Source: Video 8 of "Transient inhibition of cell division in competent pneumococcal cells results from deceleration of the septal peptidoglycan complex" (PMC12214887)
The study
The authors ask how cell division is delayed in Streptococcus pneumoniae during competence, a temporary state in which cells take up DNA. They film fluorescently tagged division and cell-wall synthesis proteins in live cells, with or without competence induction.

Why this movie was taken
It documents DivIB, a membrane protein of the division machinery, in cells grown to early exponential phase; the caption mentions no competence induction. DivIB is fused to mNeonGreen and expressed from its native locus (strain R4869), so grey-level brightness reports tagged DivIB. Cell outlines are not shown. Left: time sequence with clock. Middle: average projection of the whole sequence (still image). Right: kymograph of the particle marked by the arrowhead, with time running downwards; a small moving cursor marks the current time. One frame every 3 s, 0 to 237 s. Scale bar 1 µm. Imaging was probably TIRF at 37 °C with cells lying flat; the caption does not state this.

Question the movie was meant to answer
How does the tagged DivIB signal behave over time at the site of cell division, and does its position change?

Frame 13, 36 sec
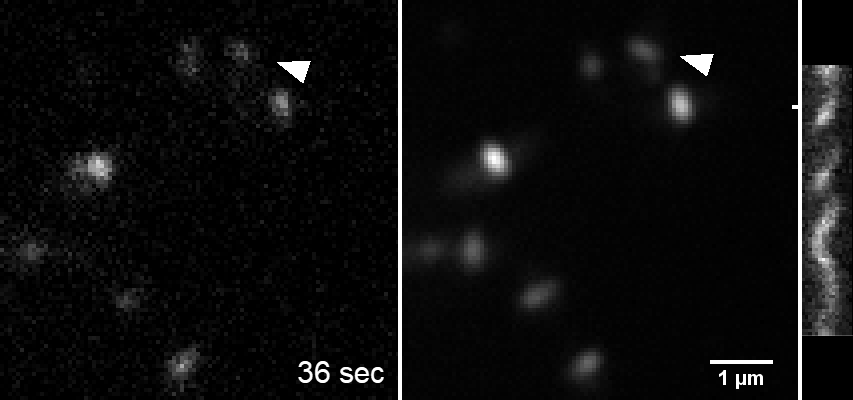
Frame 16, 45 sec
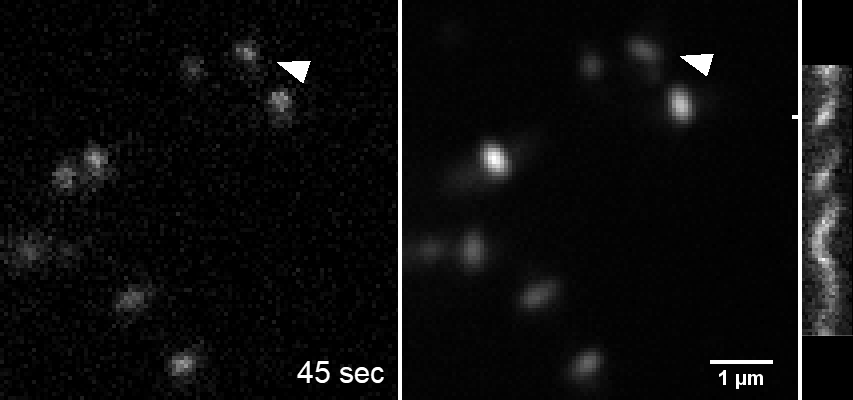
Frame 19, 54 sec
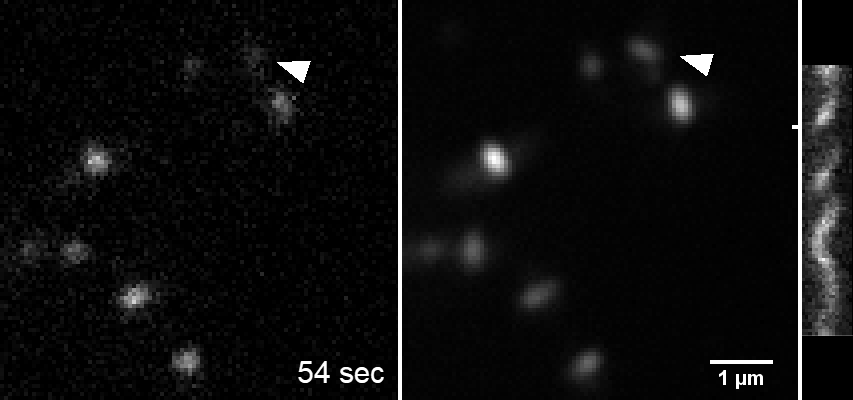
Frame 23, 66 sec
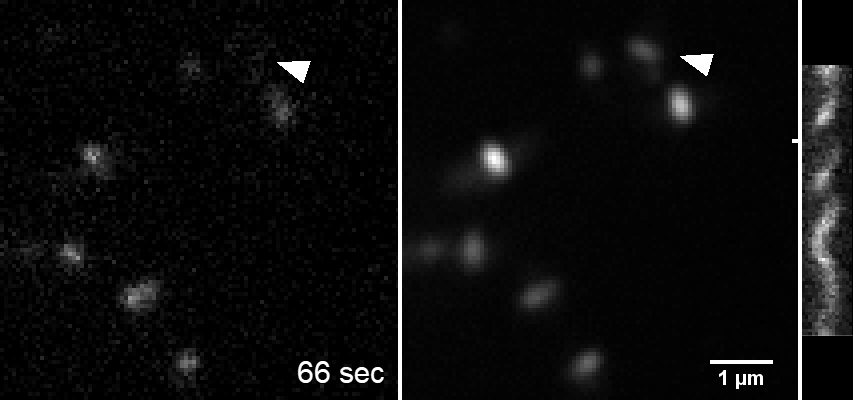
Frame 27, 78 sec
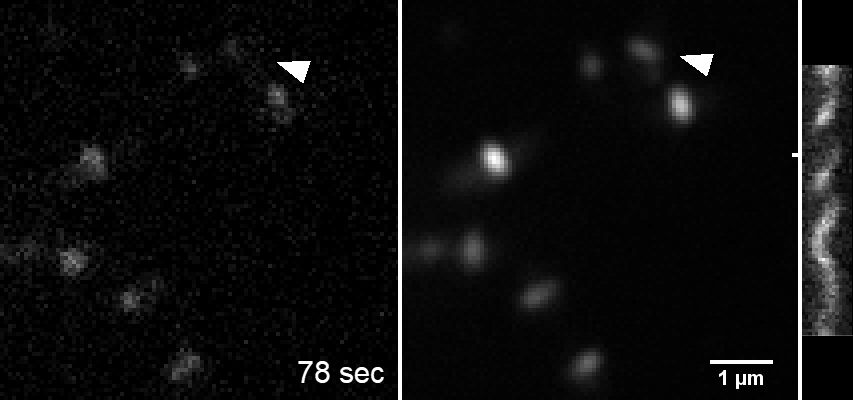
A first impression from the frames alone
Recurrent same-direction passes may be one DivIB complex circling a small ring; the projected 10–13 nm/s would then be about 17–20 nm/s along the ring. Seen: DivIB passes start at about 30, 75 and 123 s from the same end, each spanning about 0.3 µm, with dark gaps after the first two. A weaker fourth starts near 210 s, about two intervals after the third. My summary argued that one circling complex could not return in 45–50 s, but it used the projected speed as if it were the speed around the ring. If 0.3 µm is the ring diameter, the circumference is about 0.94 µm. One lap in about 47 s is then about 20 nm/s along the ring, while the mean projected speed is 2D/T, about 13 nm/s, as measured. A single circling complex is therefore viable for the first two intervals, and its true speed would match the reported PBP2x mean (21.9 ± 12.8 nm/s, PMC6386697). The fade by 15 s even fits the tail of an earlier pass. Against a simple clock, the third pass plus its return takes about 75–85 s. If 0.3 µm is only the illuminated chord of a wider ring, one lap would be too slow and several complexes are needed.

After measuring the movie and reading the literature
Repeated DivIB passes: steady circling does not fit
At one pneumococcal division site, a tagged division protein crosses three times in the same direction, but the crossings are too slow and the dark intervals too short for one complex lapping a small ring at constant speed; what does cause the repeats is untested.

DivIB belongs to the membrane complex thought to activate the septal wall synthase. In a cell lying flat, such complexes appear to cross a short bar, the lit face of the division ring. The question was whether three like-directed crossings at the arrowed site are one complex lapping a small ring. Identity and ring diameter could not be measured, so the cause stays untested; the movie can only test whether steady circling fits.

The passes are real: 3 of 3 clear passes run the same way, starting near 30, 75 and 117-120 s and covering about 0.3-0.36 µm [24, 32, 36]. My rebuilt kymograph matches the printed one (r = 0.94) [18]. The third pass turns round in full brightness and returns over about 40 s [24]. A fourth is too weak to count. Drift is at most about 12 nm [4].

The first reader's arithmetic is right, but its predictions fail here. A 47 s lap of a 0.3 µm ring should reach 20 nm/s in mid-pass; simulated laps through my fit gave 17.3 ± 0.8 nm/s. The real passes show 11-12 nm/s in 3 of 3 mid-pass windows [36]. Seen and hidden halves should each last 23.5 s; the passes last 27-36 s and the hidden intervals about 12-18 and 6-12 s [32]. Only the second is clearly too short. Straight segments fit better than a constant-period orbit [36].

Several measurements lean the other way. Pass 3, and pass 2 in one of two fits, slow slightly towards their ends [31]. A free orbit 0.24 µm wide with a 53 s period fits moderately, though worse than segments [36]. The site is narrow (432 nm against about 530-730 nm for most septa in other movies [25, 33]), so a small ring is possible. One gap frame has the weak spot midway [32]. Uneven circling is therefore not excluded.

The simplest reading is successive patches or re-binding, with one reversal. None of the other 6 sites shows such a sequence by eye [25]; printed kymographs in 2 of 5 other movies (FtsZ, RodA) show repeated like-directed streaks [26].

The paper reports DivIB at 22.3 ± 6.0 nm/s [5], from kymograph slopes [8]; this one site runs at about half that. Same-direction reappearance was already studied for pneumococcal FtsZ, where circling was rejected from ring size [27]. DivIB runs around the septum and reversals are known in S. aureus [28]. What is left is one DivIB site showing a known kind of motion.

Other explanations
1. One complex, constant-speed circling on about 0.3 µm (first reader). FOR: intervals 45 and 43 s; site length 432 nm FWHM against 294 nm across [25], giving about 0.38 µm if the whole ring is lit (inference), narrower than most septa in the ComM, FtsZ, PBP2x and RodA movies (about 530-730 nm [33]); end slowing in passes 2-3 [31]. AGAINST: mid-pass speed, short gaps, bright 40 s reversal, all-pass sinusoid 27,825 versus 17,460 for segments [36]. About 5%.
2. One complex circling unevenly: slow in front, fast or diffusive behind. Not excluded; identity is lost in the gaps. About 9%.
3. One patch on the near face that detaches or diffuses back between passes. FOR: bright reversal in pass 3. AGAINST: no clear return track in either gap; in several gap frames a two-spot fit puts weak signal at both ends [32], but amplitudes are near background and the far end lies near a neighbour. About 14%.
4. Drift, focus or display artefact. AGAINST: about 12 nm drift [4]; neighbouring sites change independently [25]. About 2%.

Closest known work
Nearest: PMC6386697 (opened, passages [27, 35]). S. pneumoniae FtsZ: intervals between filaments reappearing in the same direction, 164 events, mostly random except 28-37 s; circling rejected because a 0.80 µm ring is about 2,500 nm around. Same question and species; differs in protein, ring size and sample size. It also says PBP2x and FtsW move one way or the other for up to 30 s.
PMC10994846 (opened, passages [28]). S. aureus: single DivIB, FtsW and PBP1 molecules move around the septum, some tracks spanning the circumference (about 3 µm in 180 s), a fraction reversing. Differs in species, labelling and ring size; makes lap-scale motion and reversal plausible.
PMC12214887 (source, opened): DivIB processive and bidirectional, no recurrence analysis.
PMC10994842 (search result only [29], not opened): processive PBP2B in B. subtilis.
LEFT AS NEW: one DivIB site with three like-directed passes, and a test against circling.

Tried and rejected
A 3-frame-mean 2D track jumped sideways in the dim gaps [24]; gap timing rests on per-frame fits [32]. The first segment fit failed to converge and wrongly favoured the sinusoid over the first two passes [32]; a grid search replaced it [36]. First kymograph match used the wrong scale (r = 0.82 [4]); native sampling gave 0.94 [18]. Arrowhead light was cut from the final fits [36]; the earlier speed and gap fits [31, 32] kept two more edge columns, so far-end weak signals there are less secure. A 1-in-8 argument from four passes was dropped: only three are clear. Not run: the gap-timing read-out on simulated laps, and an automated recurrence measure for other sites and movies.

